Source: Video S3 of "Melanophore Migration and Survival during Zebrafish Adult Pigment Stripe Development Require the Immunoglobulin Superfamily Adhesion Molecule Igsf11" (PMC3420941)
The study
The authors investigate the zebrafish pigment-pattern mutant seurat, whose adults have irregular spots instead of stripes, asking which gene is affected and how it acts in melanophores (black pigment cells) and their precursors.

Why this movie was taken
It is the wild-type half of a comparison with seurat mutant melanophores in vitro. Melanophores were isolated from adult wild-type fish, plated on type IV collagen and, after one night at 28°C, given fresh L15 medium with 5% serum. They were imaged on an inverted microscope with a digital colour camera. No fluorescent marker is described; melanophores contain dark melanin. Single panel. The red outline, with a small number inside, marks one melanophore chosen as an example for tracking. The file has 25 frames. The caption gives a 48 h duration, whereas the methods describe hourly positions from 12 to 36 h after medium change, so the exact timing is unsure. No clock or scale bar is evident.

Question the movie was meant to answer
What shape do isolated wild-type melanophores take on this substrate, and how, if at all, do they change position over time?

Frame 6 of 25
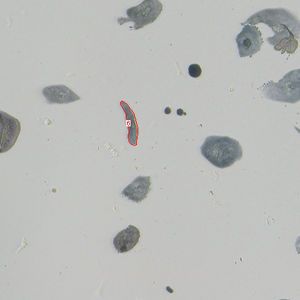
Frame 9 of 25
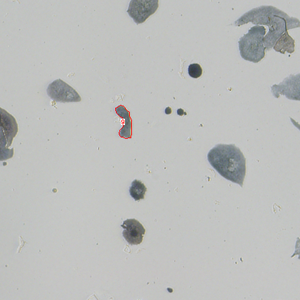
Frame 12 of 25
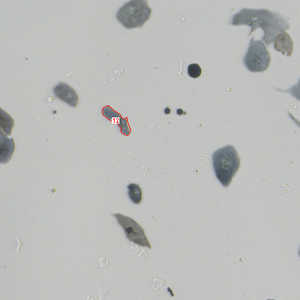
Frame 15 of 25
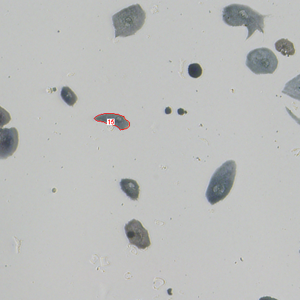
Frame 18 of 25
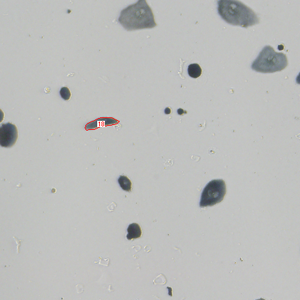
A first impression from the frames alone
A pale melanophore vanishes onto its neighbour as a dark spot, which stays nearly fixed over the substrate and later comes out as a sphere. Seen: the pale partner is present at frame 5 and gone at frame 6, when a compact dark spot appears at the contact end of its neighbour. From about frame 9 to 17 the neighbour goes from ragged disc to spindle to polygon, yet the spot barely moves relative to the substrate and so changes place within the cell. A knob shows near that place at frame 18, a sphere stands out at another side in frames 22-24, and it no longer stands free at frame 25. Inference: the partner probably collapsed to a substrate-attached remnant that the neighbour spread over or around, then displaced once it contracted. Engulfment followed by expulsion is an alternative. Known: non-professional phagocytes can take up dying neighbours. Whether this melanophore did so is unproven.

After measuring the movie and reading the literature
A pigment cell collapses into its neighbour's spot
In one touching pair of zebrafish black pigment cells in a dish, one cell disappears between two frames and a small dark ball appears on, under or in the other, shifts with it and perhaps pokes out later; the movie cannot show whether the ball was swallowed or merely stuck.

What cannot be tested comes first: there are no intermediate frames, membrane label, depth sections or death marker, so swallowing, riding on top and lying beneath look alike. This is one event in one movie.

The event itself is visible. A pale melanophore touches a browner one through frame 5; at frame 6 it has gone and a compact dark spot lies in the brown cell where they met. No comparable spot preceded it. It remains a sharp body of 35-51 px. Such spots are uncommon: 21 hits in 169 spread-cell frames of wild type, nine of them this spot and seven another collapsed cell's sphere at its neighbour's edge; four in 82 in the mutant movie. Both sustained wild-type runs follow collapse of a touching cell.

The claim that the spot stays nearly fixed is weak. Against immobile spheres it moved about 21 px between frames 6 and 10, the neighbour retracting the same way. In frames 9-17 it scatters a little less on the substrate than relative to the cell, but the cell hardly moves then. A remnant glued to the dish does not explain the early move.

From frame 18 the neighbour contracts; a knob, then in frames 22-24 a sphere of like size, stands at its edge, gone by frame 25. Frames 19-21 do not resolve it, and dark bodies drift through both cultures, so a chance arrival is possible.

Two measurements go against a whole engulfed cell. Collapsing cells lose apparent pigment; scaled to them, the pale cell should read about 12-20 density units, but the spot's excess is 7-9. The neighbour's total did not rise detectably. Overlap in a dense cell lowers both, so a fragment or a compact cell remains possible, but so does the neighbour's own clumped pigment. A brown mutant cell has such a patch, though larger and central.

A sphere does not prove death: mutant melanophores rounded and respread.

The paper plots only isolated survivors and excluded interacting cells; Figures 5 and S6 add nothing on this. Uptake of dead neighbours by ordinary cells, uptake of dying melanocytes by fibroblasts, and exit of an internalised cell are known elsewhere. I judge it a single suggestive case of a known kind: probably material from the partner held by the neighbour, with uptake and release unproven.

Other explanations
1. Substrate-attached remnant overspread by the neighbour (first reader's choice), about 10%: slight substrate preference in frames 9-17; against, the 21 px move between frames 6 and 10 and a different exit side.
2. Engulfment then expulsion, about 12% (part of the 65% above): edge-to-centre movement and a later sphere fit; against, no evidence of depth, and a body riding on top would look the same; the exit is untracked.
3. Partner floated off and the spot is the neighbour's own clumped pigment, about 25%: for, the pigment shortfall above, the unchanged total of the neighbour (about 122-127 before, 121-126 in frames 10-17) and a dark central patch in a brown S4 cell in frames 1-14; against, that patch is larger (62-128 px), central (within 3.7 px) and less sharp, while this spot begins at the contact edge.
4. For the late part alone, drifting debris or a bleb, about 30%: small dark bodies drift in both movies, and the sphere is gone by frame 25.
5. Fusion of the two cells: the total falls by about 45; no positive support.

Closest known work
Nearest opened: PMC6695441 (passages): homotypic uptake of necrotic cells in 21 of 21 normal tissue cell lines, with labels; would make uptake ordinary if it happened here. No melanophores in the passages read.
PMC7461560 (opened, passages): human dermal fibroblasts take up apoptotic melanocytes and melanosome clusters; pigmented cargo the same, the taking cell and species differ.
PMC5624876 (opened, passages): entosis in adherent tumour cells; inner cell left in 4 of 13 time-lapse cases; same in-and-out form, internalisation shown there and not here.
PMC3420941 (opened): source; same culture, event not described.
PMC3664566 (search result only): vps11 and zebrafish melanophore survival.
Left as new: at most the cell type, a melanophore beside a melanophore, in one unproven event. Searches 12, 14, 19, 24, 25, 26 gave no such case, but they cover titles and abstracts only.

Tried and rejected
Colour as a test of origin: brown- and blue-derived dark bodies overlap, no verdict. Pigment mass: calibrated on collapsing cells, the spot reads below expectation, which goes against a whole cell though overlap confuses it. Neighbour total: no detectable gain after the loss. Substrate-frame against cell-frame tracking: undecided in frames 9-17, against a fixed remnant in frames 6-10. The darkest-pixel track for frames 18-23 in a check follows the contracted cell's core and was not used.

